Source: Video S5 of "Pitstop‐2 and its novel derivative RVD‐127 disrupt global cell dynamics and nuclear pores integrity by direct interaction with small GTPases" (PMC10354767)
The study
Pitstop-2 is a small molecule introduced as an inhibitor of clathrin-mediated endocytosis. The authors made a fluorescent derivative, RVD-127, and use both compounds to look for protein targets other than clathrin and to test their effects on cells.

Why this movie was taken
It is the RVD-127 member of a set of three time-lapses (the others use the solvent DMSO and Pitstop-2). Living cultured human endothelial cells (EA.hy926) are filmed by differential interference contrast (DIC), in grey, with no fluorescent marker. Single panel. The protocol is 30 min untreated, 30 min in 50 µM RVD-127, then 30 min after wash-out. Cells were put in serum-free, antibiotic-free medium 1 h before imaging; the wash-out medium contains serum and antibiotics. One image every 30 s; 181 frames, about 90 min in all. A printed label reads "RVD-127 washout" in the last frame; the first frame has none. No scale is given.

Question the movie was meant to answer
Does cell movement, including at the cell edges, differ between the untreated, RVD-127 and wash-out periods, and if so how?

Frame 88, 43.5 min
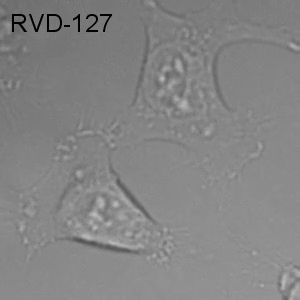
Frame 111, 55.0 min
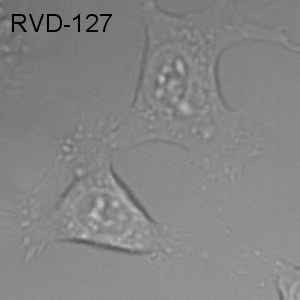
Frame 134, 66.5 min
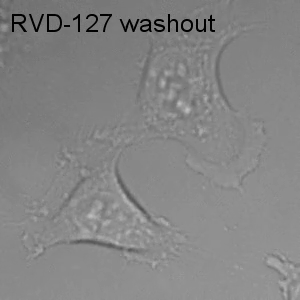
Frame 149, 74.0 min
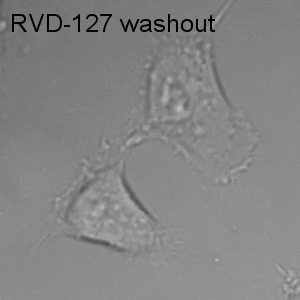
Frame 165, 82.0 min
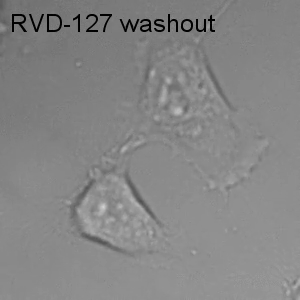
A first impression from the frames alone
The lower cell's future rear first appears as a steep shoulder during drug arrest, long before its polarity visibly reverses. Seen: a dark, steep step forms between body and fan at about 38-43 min, while outer edges are almost still. It persists through the rest of treatment, lengthens at 69-74 min and becomes the smooth rounded rear opposite the new lamella at 84.5-90 min. The reversal may therefore not be a fresh choice after wash-out: with protrusion blocked, slow redistribution of cortex or cytoplasm could have chosen the rear under drug. The notes describe shoulder and reversal separately but do not link them as one continuous structure.

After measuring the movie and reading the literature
Step in a drug-stopped cell later becomes rear
In one of three drug-treated cells, a step between the thick body and one thin flap slowly sharpened while the cell's edges were nearly still, and after wash-out moved inward to become part of the cell's back; the opposite flap had already opened before the drug, so the films do not show that the drug period chose the back.

A crawling endothelial cell has a thick body, a thin fan in front and a smooth steep rear. The first reader proposed that the lower cell's later rear was already marked during drug arrest, as a dark shoulder at the base of its old fan.

What speaks against the wider claim comes first. Of three drug-treated cells, only this one shows such a shoulder passing into a rear, and on one arc. I had supposed that the inhibitors sharpen cell margins generally; that test failed. Sectors darkened or weakened during treatment were 7 and 1 in this cell, but 3 and 4 in the upper cell, 12 and 13 with Pitstop-2, and 3 and 5 with solvent. The Pitstop-2 cell's western edge does darken, fade and end in the rear, but it is a free edge, not a body-fan step. Its strong southern edges did not become rear, and dark edge by angle before and after wash-out correlates at 0.00. Steep sides in that cell and in the upper RVD-127 cell later put out lamellae. Nor is the solvent cell a clean negative: the base of its fan darkened for a while, though nucleus and a bead lie there.

In the lower cell the shoulder is real. It darkens steadily from about -9 grey levels at 32 min to -25 at 58 min, while the fan beyond stays at zero and two reference edges change little and in opposite directions. Edge movement meanwhile falls near background. The climb is even from about 30 min, not sudden at 38; a small earlier step at 24 min coincides with a frame jump. After wash-out the band fades, partly with a focus change, and travels inward from 30 to 11.5 pixels as the upper-left part of the rear. The western remainder formed only as the fan collapsed at about 70 min.

The cell entered the drug with two fronts: its travel ended at 18-21 min and the opposite lamella opened at 22-23 min. On wash-out, small lamellae first returned at both ends. Collapse of one of two existing fans, perhaps helped by returning serum, is enough to explain the result; that is inference. Why the shoulder sharpened is untested. Swelling is shown in the paper only for Pitstop-2 with jasplakinolide present.

The passages, Figs 3-5 and supplement text do not mention the shoulder. Rear-first symmetry breaking is known in Dictyostelium. What remains new is a single cell. A fair test needs many cells, serum-matched wash-out and a myosin or RhoA marker.

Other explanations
(a) Rear chosen under drug by cortex or cytoplasm (first reader), about 10%. For: continuity on one arc in 1 of 3 drug cells; and in Pitstop-2 the W edge (-10 at 30 min to -62 at 60, then -15 at 70) does end within the rear. Against: Pitstop-2 angular correlation of end-drug with final dark edge 0.00; its S edges at 240-320 deg (-51 to -90) end at -7 to -26; its NW edge puts out a lamella at frame 148; the RVD upper cell puts out a lamella beside its steep W edge from frame 168. In the RVD lower cell the correlation is 0.47, no better than pre-drug versus final (0.45); in the upper cell 0.44, below pre-drug 0.67. (b) Polarity was already turning before drug and was only paused, about 45%, compatible with the main reading. For: travel stopped and SE lamella opened before drug. Against: W fan still very active then (4.3), so bipolar, not reversed. (c) Serum in the wash-out medium drives the collapse, about 30% as contributor: protocol. Against: no such collapse in the one DMSO cell. (d) Focus or display artefact, about 3%: reference edges. Percentages overlap.

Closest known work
Nearest opened: PMC5863766 (passages): Dictyostelium in a repellent breaks symmetry by rear retraction first, needing myosin II. Same: rear can precede front. Differs: no drug arrest, active retraction, many cells counted. PMC8595366 (opened, passages): myosin II/RhoA makes the rear of HL60 cells refractory to new inputs, and it cites directional memory (Prentice-Mott 2016, not opened). Same: stored rear. Differs: neutrophil-like cells, optogenetic input. PMC10354767 (opened): same movies; arrest, actin loss, Rac1, Pitstop-2 swelling; no shoulder. PMC3448704 and PMC8942371: abstract openings only. Left as new: one cell in which a body-fan step that sharpened during Rac1-inhibitor arrest passes into part of the later rear.

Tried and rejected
General sharpening by inhibitor: rejected (sectors darkened/weakened 7/1, 3/4, 12/13; DMSO 3/5). Upper cell W edge: -13.6 at 30 min, -15.0 at 34, about -15 to -16 to 58 min, so nearly flat; its E edge weakened from -19.0 to -15.6. Pitstop-2 W margin as a repeat: rejected, it is a free edge left as thin lamella recedes, and its S/SE edge weakened from -80 to -57. DMSO as a clean negative: not clean; a fan-base window darkened to -18.8 at 38 min and returned to -7.6 by 58 min, but nucleus and a bead lie there. Dark-pixel fraction as swelling measure: no rise with RVD-127, a fall with Pitstop-2. Abrupt onset at 38 min: rejected. Reversal as a wash-out event: SE lamella is pre-drug. Angular test used hand-set centres and three cells.

